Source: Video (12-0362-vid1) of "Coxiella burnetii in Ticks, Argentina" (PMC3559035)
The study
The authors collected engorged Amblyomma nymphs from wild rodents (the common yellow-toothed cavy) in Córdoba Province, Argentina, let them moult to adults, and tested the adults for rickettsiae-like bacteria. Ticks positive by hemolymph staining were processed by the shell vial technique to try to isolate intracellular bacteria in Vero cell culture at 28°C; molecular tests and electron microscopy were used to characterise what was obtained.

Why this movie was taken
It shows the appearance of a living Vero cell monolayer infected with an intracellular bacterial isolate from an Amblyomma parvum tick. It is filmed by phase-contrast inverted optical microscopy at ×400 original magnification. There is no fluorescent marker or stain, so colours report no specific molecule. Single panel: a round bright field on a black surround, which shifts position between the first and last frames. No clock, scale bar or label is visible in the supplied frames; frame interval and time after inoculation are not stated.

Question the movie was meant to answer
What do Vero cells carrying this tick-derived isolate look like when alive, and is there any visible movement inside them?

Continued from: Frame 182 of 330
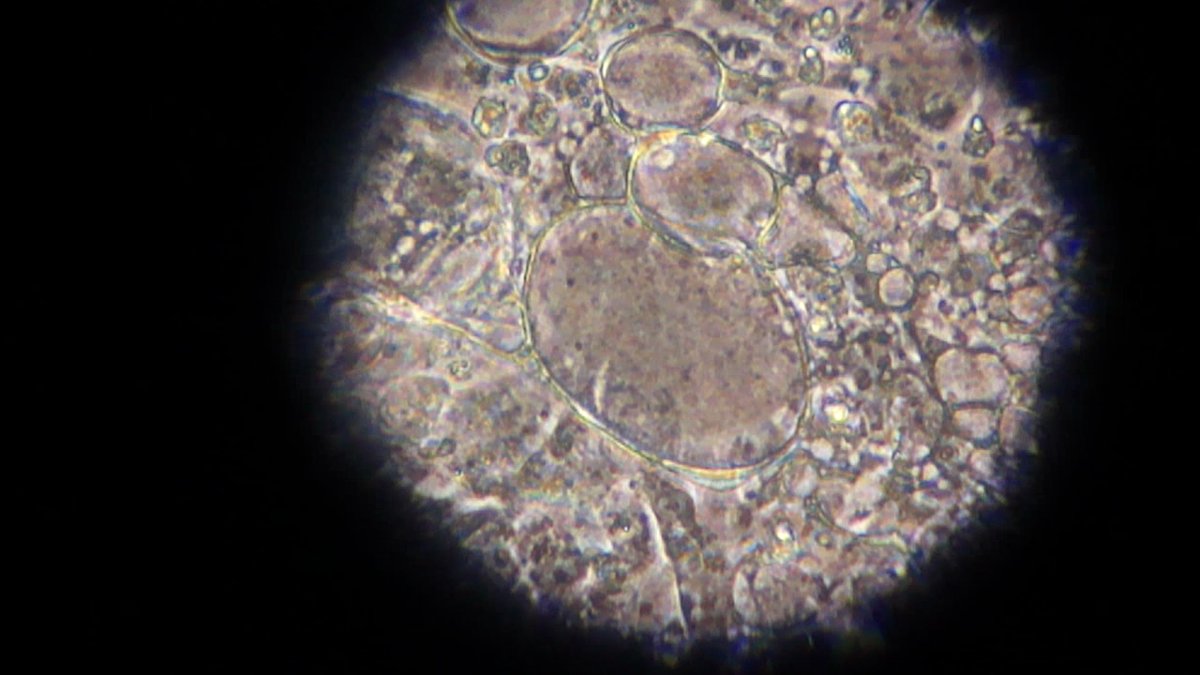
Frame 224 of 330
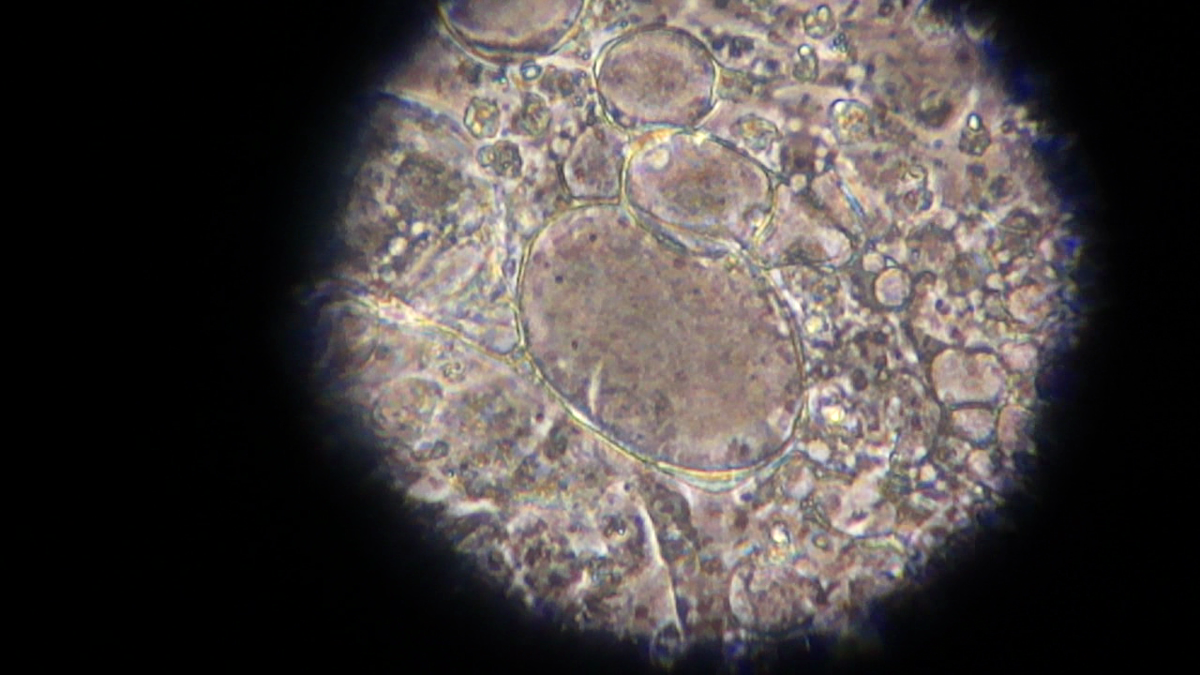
The infected cells keep their compartments at steady volume, while particles in the giant one continue to wander. Its upper conspicuous speck moves toward the side wall and away from the lower one by most of its own width; the lower speck shifts less, and in a different direction. The spacing between them therefore changes only slightly, which hides how far the upper one has gone relative to the wall. Both look darker and sharper again after fading in the previous frame; small excursions in depth or a focus change could explain that, and bacterial growth is not needed.

The independent movement supports suspension in fluid over attachment to the membrane. The specks stay in the same part of the lumen, but random diffusion over so short a time would not carry them far, so this is not evidence of restraint.

The surrounding vacuoles hold their flattened contacts without fusing, and dark granules between them show no resolvable transport. The out-of-focus disc drifting over the monolayer has by now reached one of the refractile rounded bodies; its steady path and its indifference to cell boundaries fit an object floating above the cells.

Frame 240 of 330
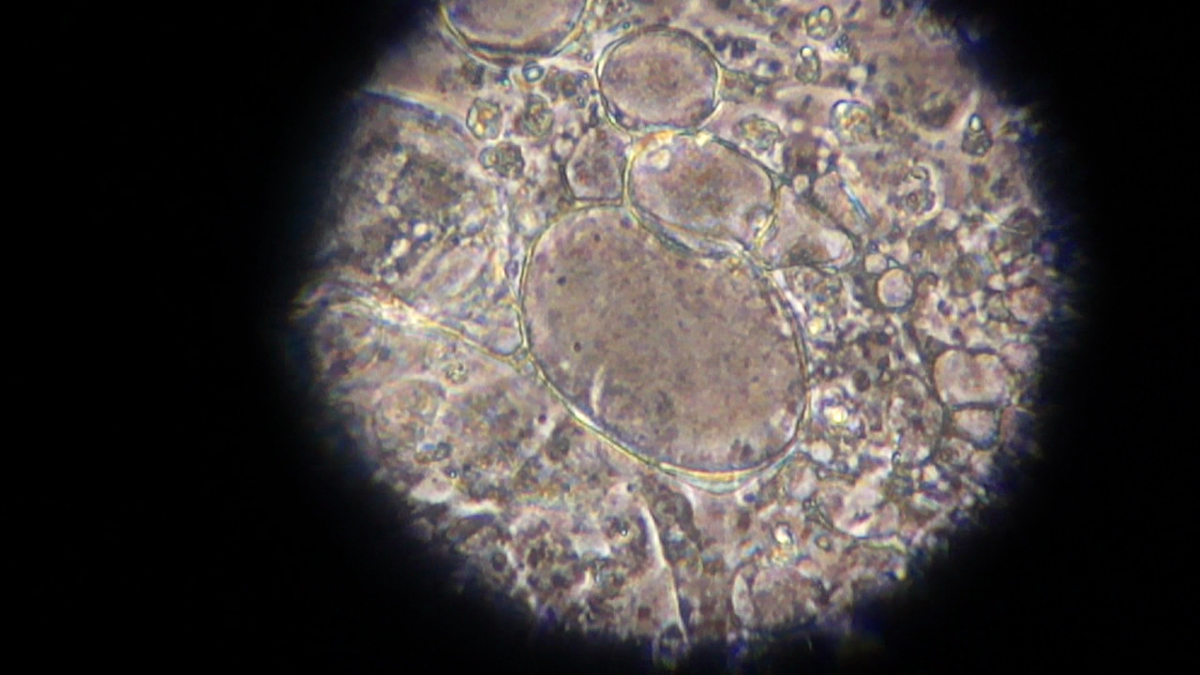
The giant compartment shows its fine particles more clearly, scattered singly across most of its area rather than packed into a dense mass. Many are darker and crisper than before, but so are granules in the surrounding cells, so better focus explains their emergence and there is no need to invoke bacterial multiplication or release. If they are bacteria, this loose dispersal fits a spacious, fluid-filled vacuole better than the compact clusters known for Ehrlichia and Anaplasma. Some could still lie in the thin cytoplasm above or below the compartment.

The conspicuous specks near the wall make no measurable move in this short stretch. The fine pattern nevertheless differs from frame to frame, by clearly more than the texture of the granular cytoplasm, and the difference is larger still in the rounded compartments beside the giant one. Sharpening alone should affect high-contrast cytoplasm at least as much, so mobile particles are the likelier cause.

The host cells stay structurally quiet: the isolated round vacuole and the flat-faced ones hold their size and contacts, without fusion or rupture. Cells fading at one edge are only losing illumination.

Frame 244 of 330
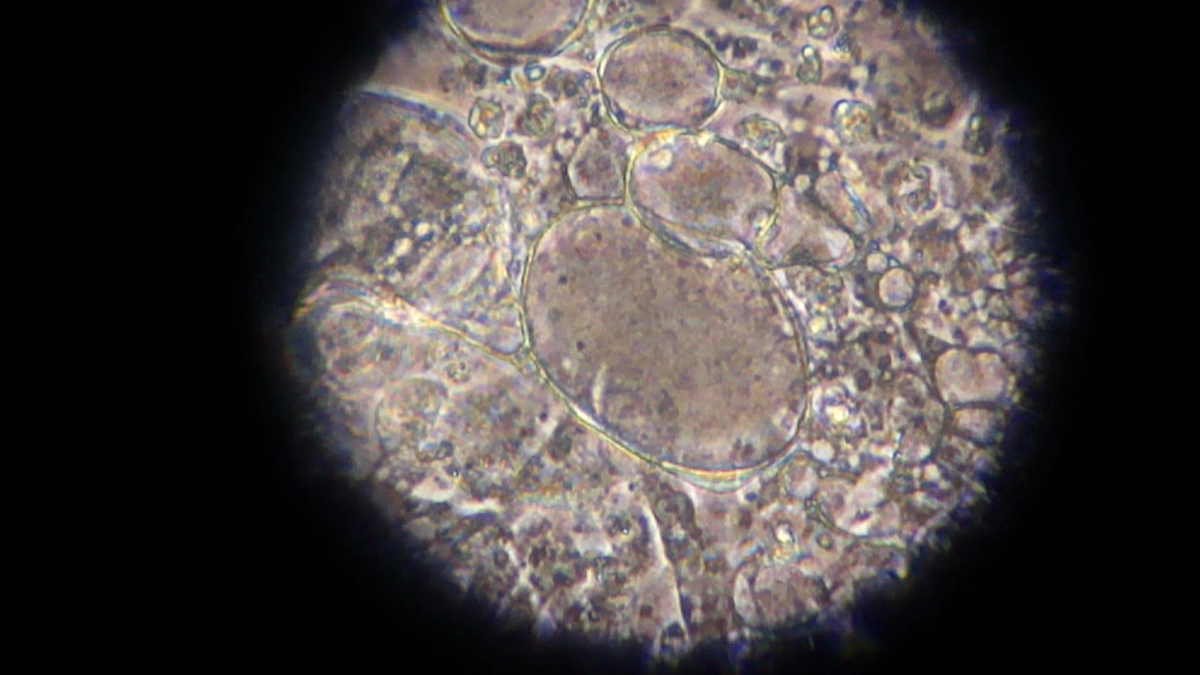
The infected cells do not reorganise over these four frames: the giant compartment and its rounded neighbours keep their size and contacts. Its two conspicuous specks move only with the whole monolayer, within measurement error. The finer specks remain scattered singly across the compartment, with no path I can follow, so this interval adds nothing for or against Brownian motion. Cells dimming along one margin are losing illumination, not detaching.

One neighbouring vacuole is worth noting for its shape. Its upper side has a shallow notch between two lobes, with no clear partition running between them, and it keeps this outline throughout. It could be the product of an earlier fusion, which would fit a Coxiella-like habit, but a fused, fluid-filled vacuole should round up unless something restrains it. Dents from crowding neighbours, or two overlapping vacuoles, explain the shape equally well, and no fusion is seen here.

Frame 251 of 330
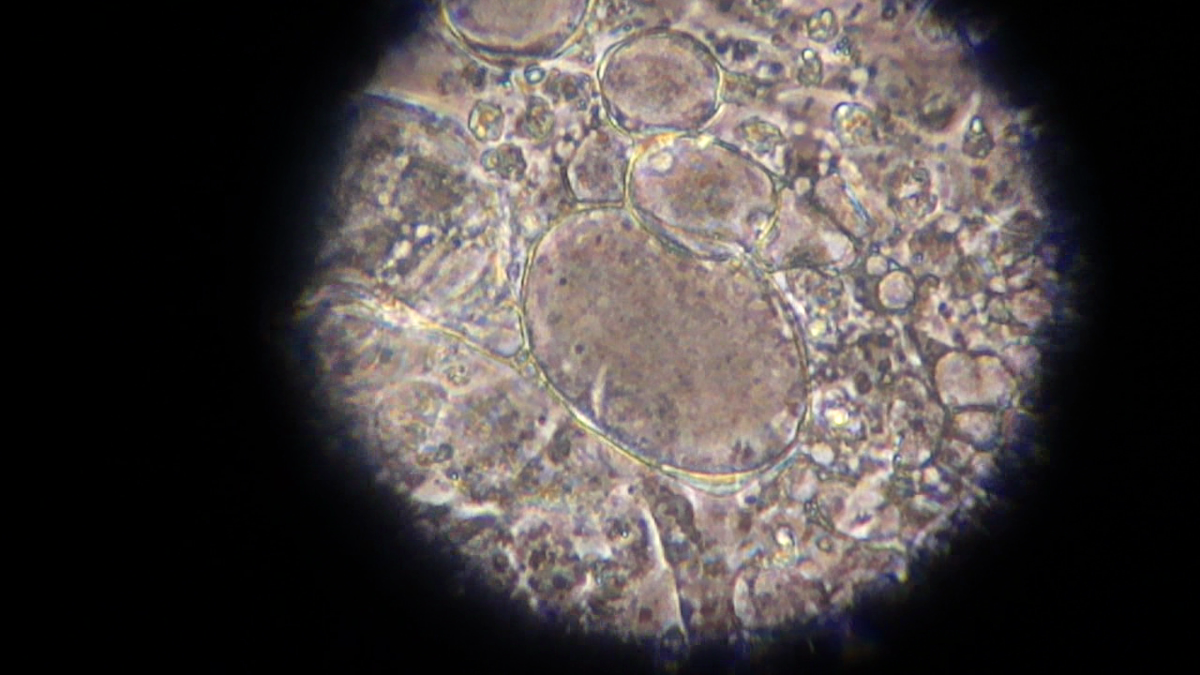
The infected cells keep their organisation over these seven frames, with no fusion, swelling or rupture. The giant compartment and its neighbours shift together by a tiny amount, and host cells that appear along one margin were already there and are only better lit.

The conspicuous specks beside the giant compartment's wall stay in place within measurement error. The fine texture is not still, however: inside the rounded compartments next to the giant one it rearranges several times more than in granular cytoplasm, and about twice as much in the giant lumen itself. Individual paths cannot be followed by eye, but still membranes around changing contents are what particles jiggling in fluid would give.

The notched neighbouring vacuole also keeps both lobes. The indentation between them looks a little more distinct now, but nearby vacuole edges have sharpened as well, so the vacuole is not visibly dividing. A recently fused fluid-filled vacuole with a tense membrane would normally round up within seconds, so this persistence slightly favours a dent from crowding or two overlapping compartments, although the short interval cannot exclude a restrained fusion product.

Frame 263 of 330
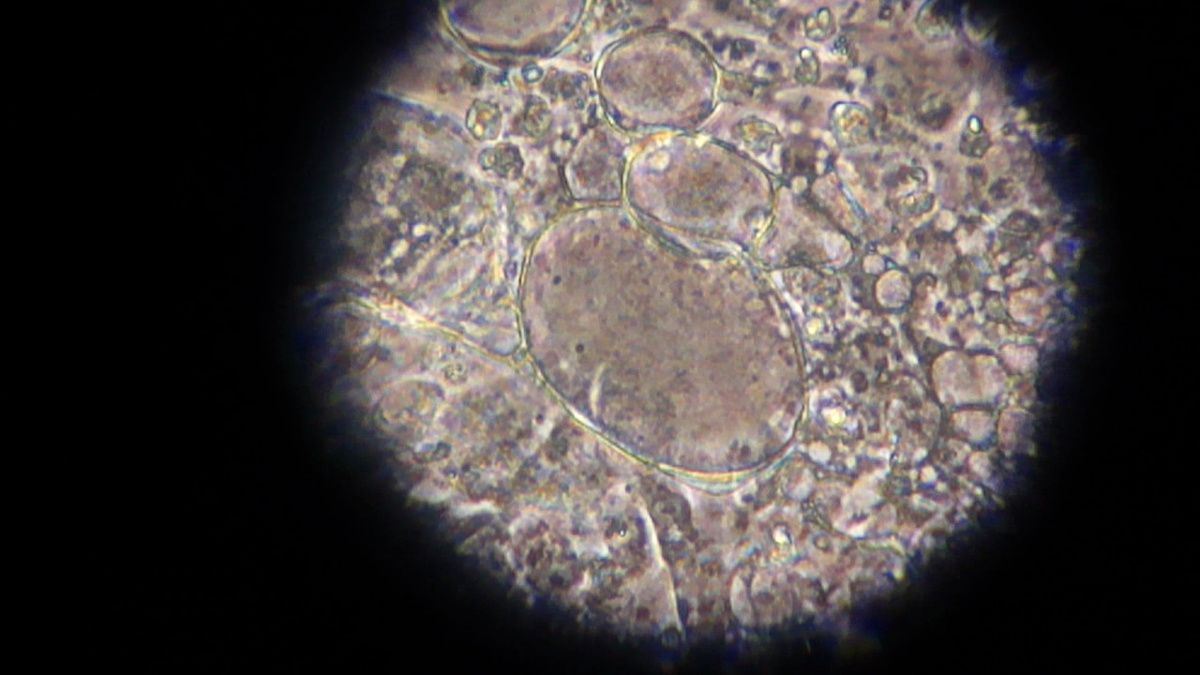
The infected cells keep their compartments intact, with no fusion, swelling or rupture, while the focal plane appears to shift slightly. Inner detail of one refractile rounded body changes gradually, but the out-of-focus disc drifting above the monolayer is now passing over that body, so the overlying object, with some refocusing, explains the change without active remodelling.

The notched vacuole keeps its outline, but the indentation becomes shallower-looking and the faint line below it fades. A full partition would be less likely to vanish so easily, so a surface crease, an overlapping edge or mobile contents at another depth fits better than division, and rounding after fusion cannot be claimed.

In the giant compartment, both conspicuous specks move, and in opposite directions: the upper toward the side wall and the lower inward, each by nearly half its own width, while the wall, curved streak and cytoplasmic granules stay together. Opposed movement of two particles rules out field drift and argues against a current carrying both; independent Brownian jiggling in fluid fits. The finer specks also rearrange, most actively in the neighbouring rounded compartments.

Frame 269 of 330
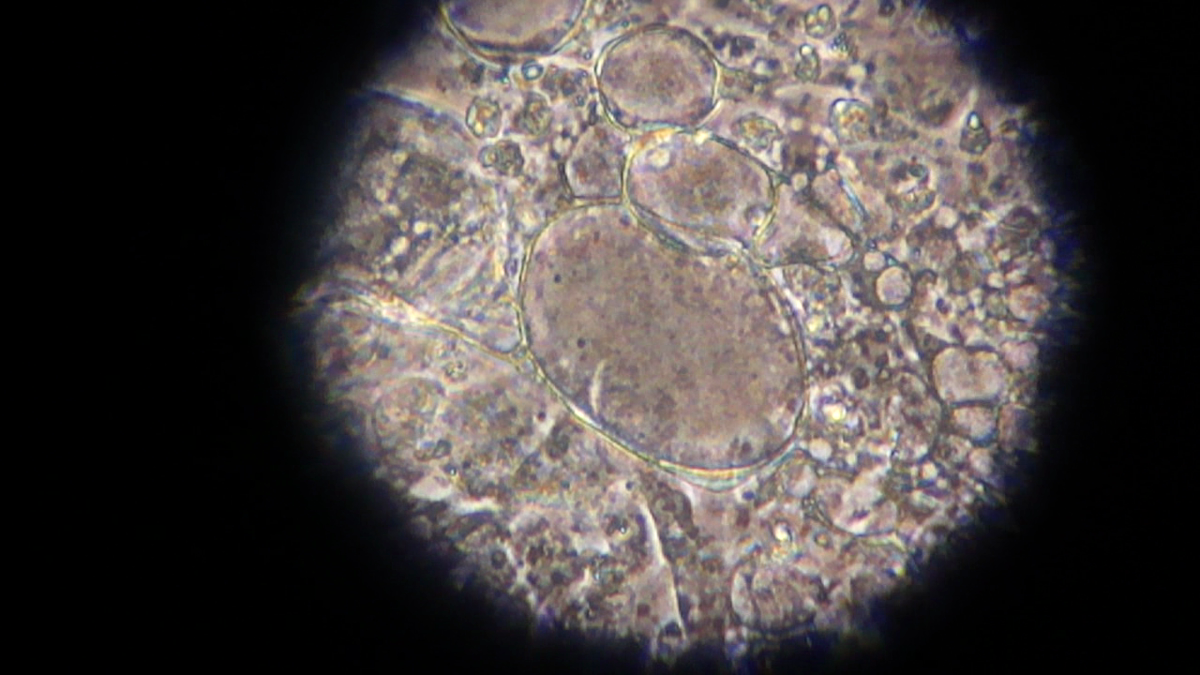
The lower conspicuous speck in the giant compartment moves toward the upper one, narrowing the gap between them by about half a speck's width, while the wall and curved streak show only the small displacement shared by the monolayer. The change is more than twice the error seen for fixed cytoplasmic granules, and it partly opposes the separation seen earlier. A particle that shifts one way and later back is more consistent with Brownian jiggling than with a steady current or directed swimming. It still does not show whether the particle is a bacterium or cell debris.

The host cells keep their compartments intact, with no fusion, swelling or rupture, and the notched vacuole retains its two lobes. Bright centres in some refractile rounded bodies dim again, which refocusing or the object passing above could produce, so active remodelling need not be invoked. The finer specks again vary without paths that the eye can follow, but the texture keeps changing mainly inside the rounded compartments and much less in the cytoplasm.

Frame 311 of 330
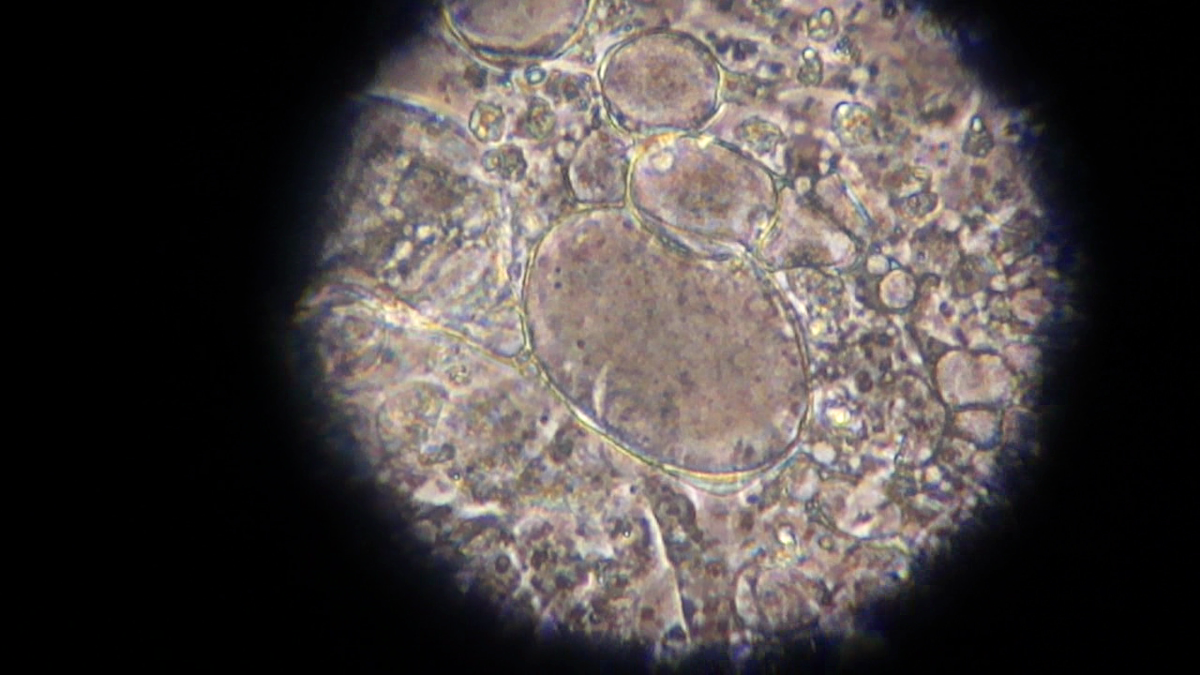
This is the clearest stretch for movement inside the vacuoles, because image scale and focus are now almost constant. The infected cells keep their vacuoles at steady volume, with no fusion, swelling or rupture, yet the contents of the giant compartment and the rounded ones beside it rearrange continuously. The changing texture fills each lumen and stops at its wall, while granular cytoplasm between them is nearly still; the small isolated round vacuole is much quieter, so brightness or vacuole shape alone does not produce the effect. Fine dots followed over a few frames spread from their starting points, whereas cytoplasmic granules do not. Some rounded compartments could instead be swollen cell blebs, whose cytoplasm can also become unusually fluid (PMC7817837).

Both conspicuous specks wander, each by about half its own width or more, and end closer together. Independent Brownian motion in fluid explains this; swimming is not seen.

The notched vacuole keeps both lobes, which again favours crowding or overlap over recent free fusion. A small dark spot near its lower wall, present since early in the movie, stays in place and may be stuck to the membrane or lie in cytoplasm. The disc drifting overhead moves on past the refractile body.

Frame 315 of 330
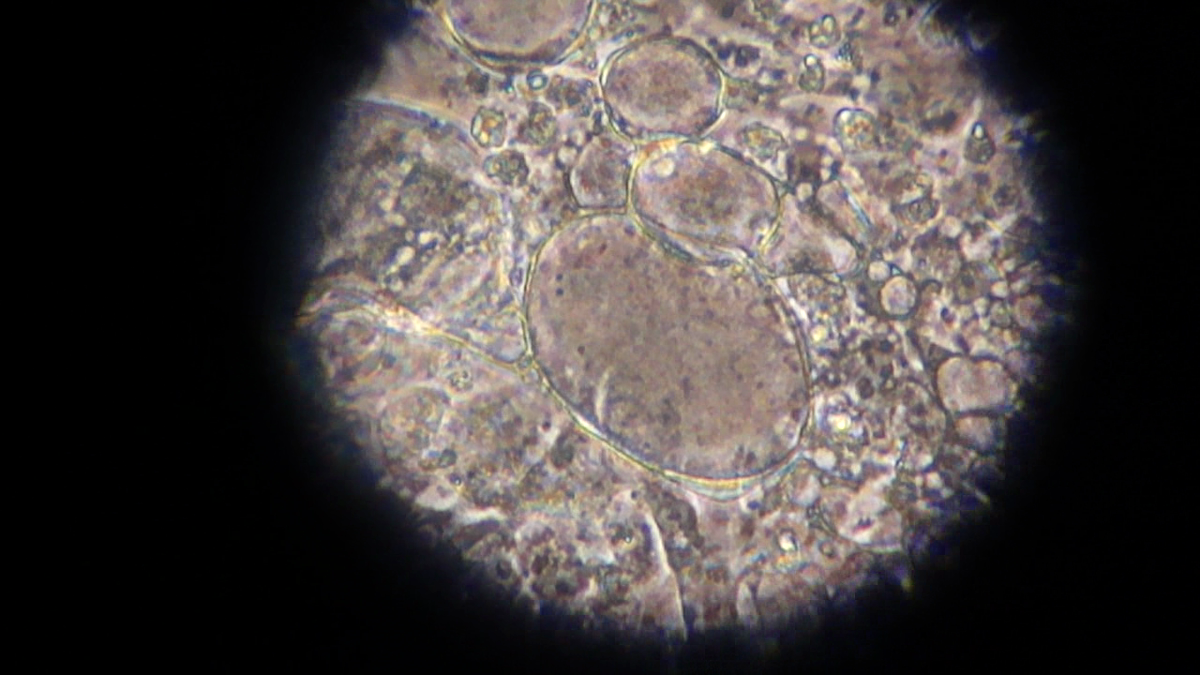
The infected cells do not reorganise over these four frames. The giant compartment and its rounded neighbours shift together with the whole monolayer and keep their volumes and contacts, and the notched vacuole keeps both lobes. Cells dimming along one margin are losing illumination, not detaching.

Near the far end of the giant compartment, a small group of dark specks beside the wall keeps its grouping through every step, and it has kept the same arrangement since the movie began. Bacteria loose in watery fluid should drift apart over that time, as dots elsewhere in the lumen do, so these are probably stuck to the membrane or are granules in the thin cytoplasm pressed against it. They also serve as a built-in reference showing that the movement elsewhere is not an imaging effect. The lower conspicuous speck near the opposite wall stays put within error over these few frames. The fine dots across the lumen keep varying, but slight defocus makes this interval a poor one for judging them.

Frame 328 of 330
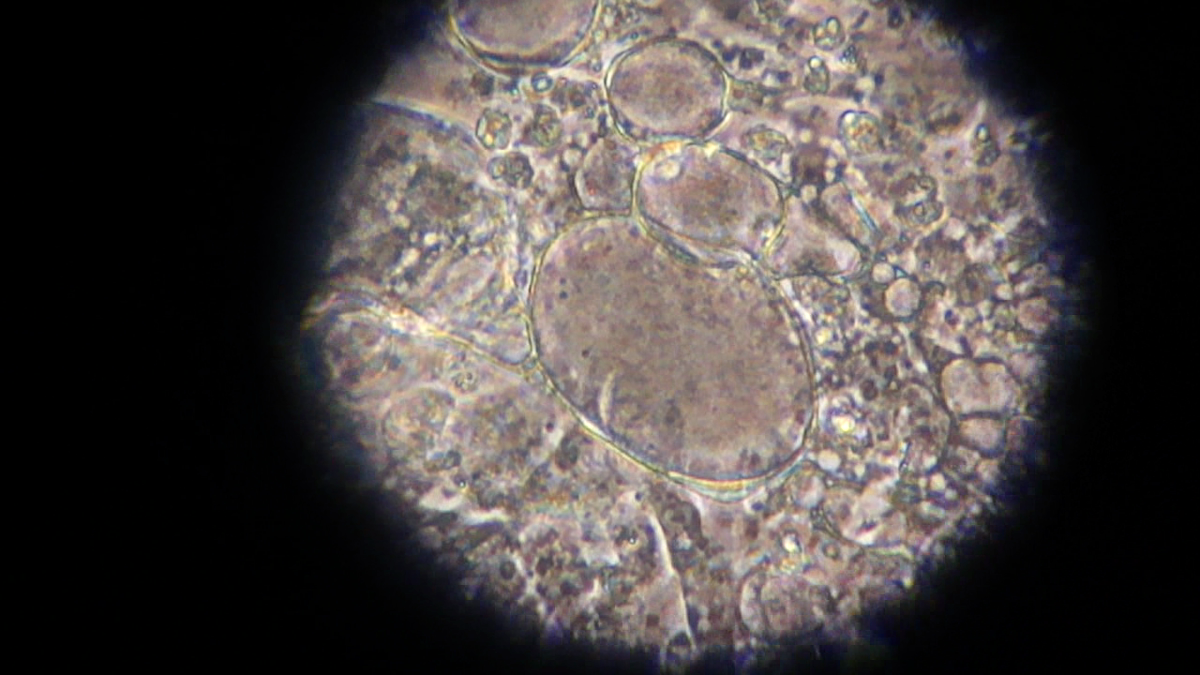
The infected cells keep large, stable vacuoles that do not fuse, swell or rupture. The host cells along one margin, including a rounded, granular body, were already there and only become better lit. The notched vacuole keeps both lobes, and the flat boundary with the vacuole below it stays intact. Its indentation looks crisper along with nearby edges, so this is probably focus rather than division.

In the giant compartment, any shift of the two conspicuous specks relative to the wall is close to measurement error. The far-end group stays beside the wall but looks less distinct, which a slight focus change explains without dispersal. Fine dots remain scattered across the area, and the texture inside the neighbouring rounded compartments keeps rearranging more than the cytoplasm around them.

Overall, a spacious vacuole with singly dispersed particles best resembles the Coxiella-type arrangement. The movements seen so far, independent, reversing and unaccompanied by any motion of the walls, fit Brownian jiggling in fluid, but appearance alone identifies neither the particles nor the bacterium.

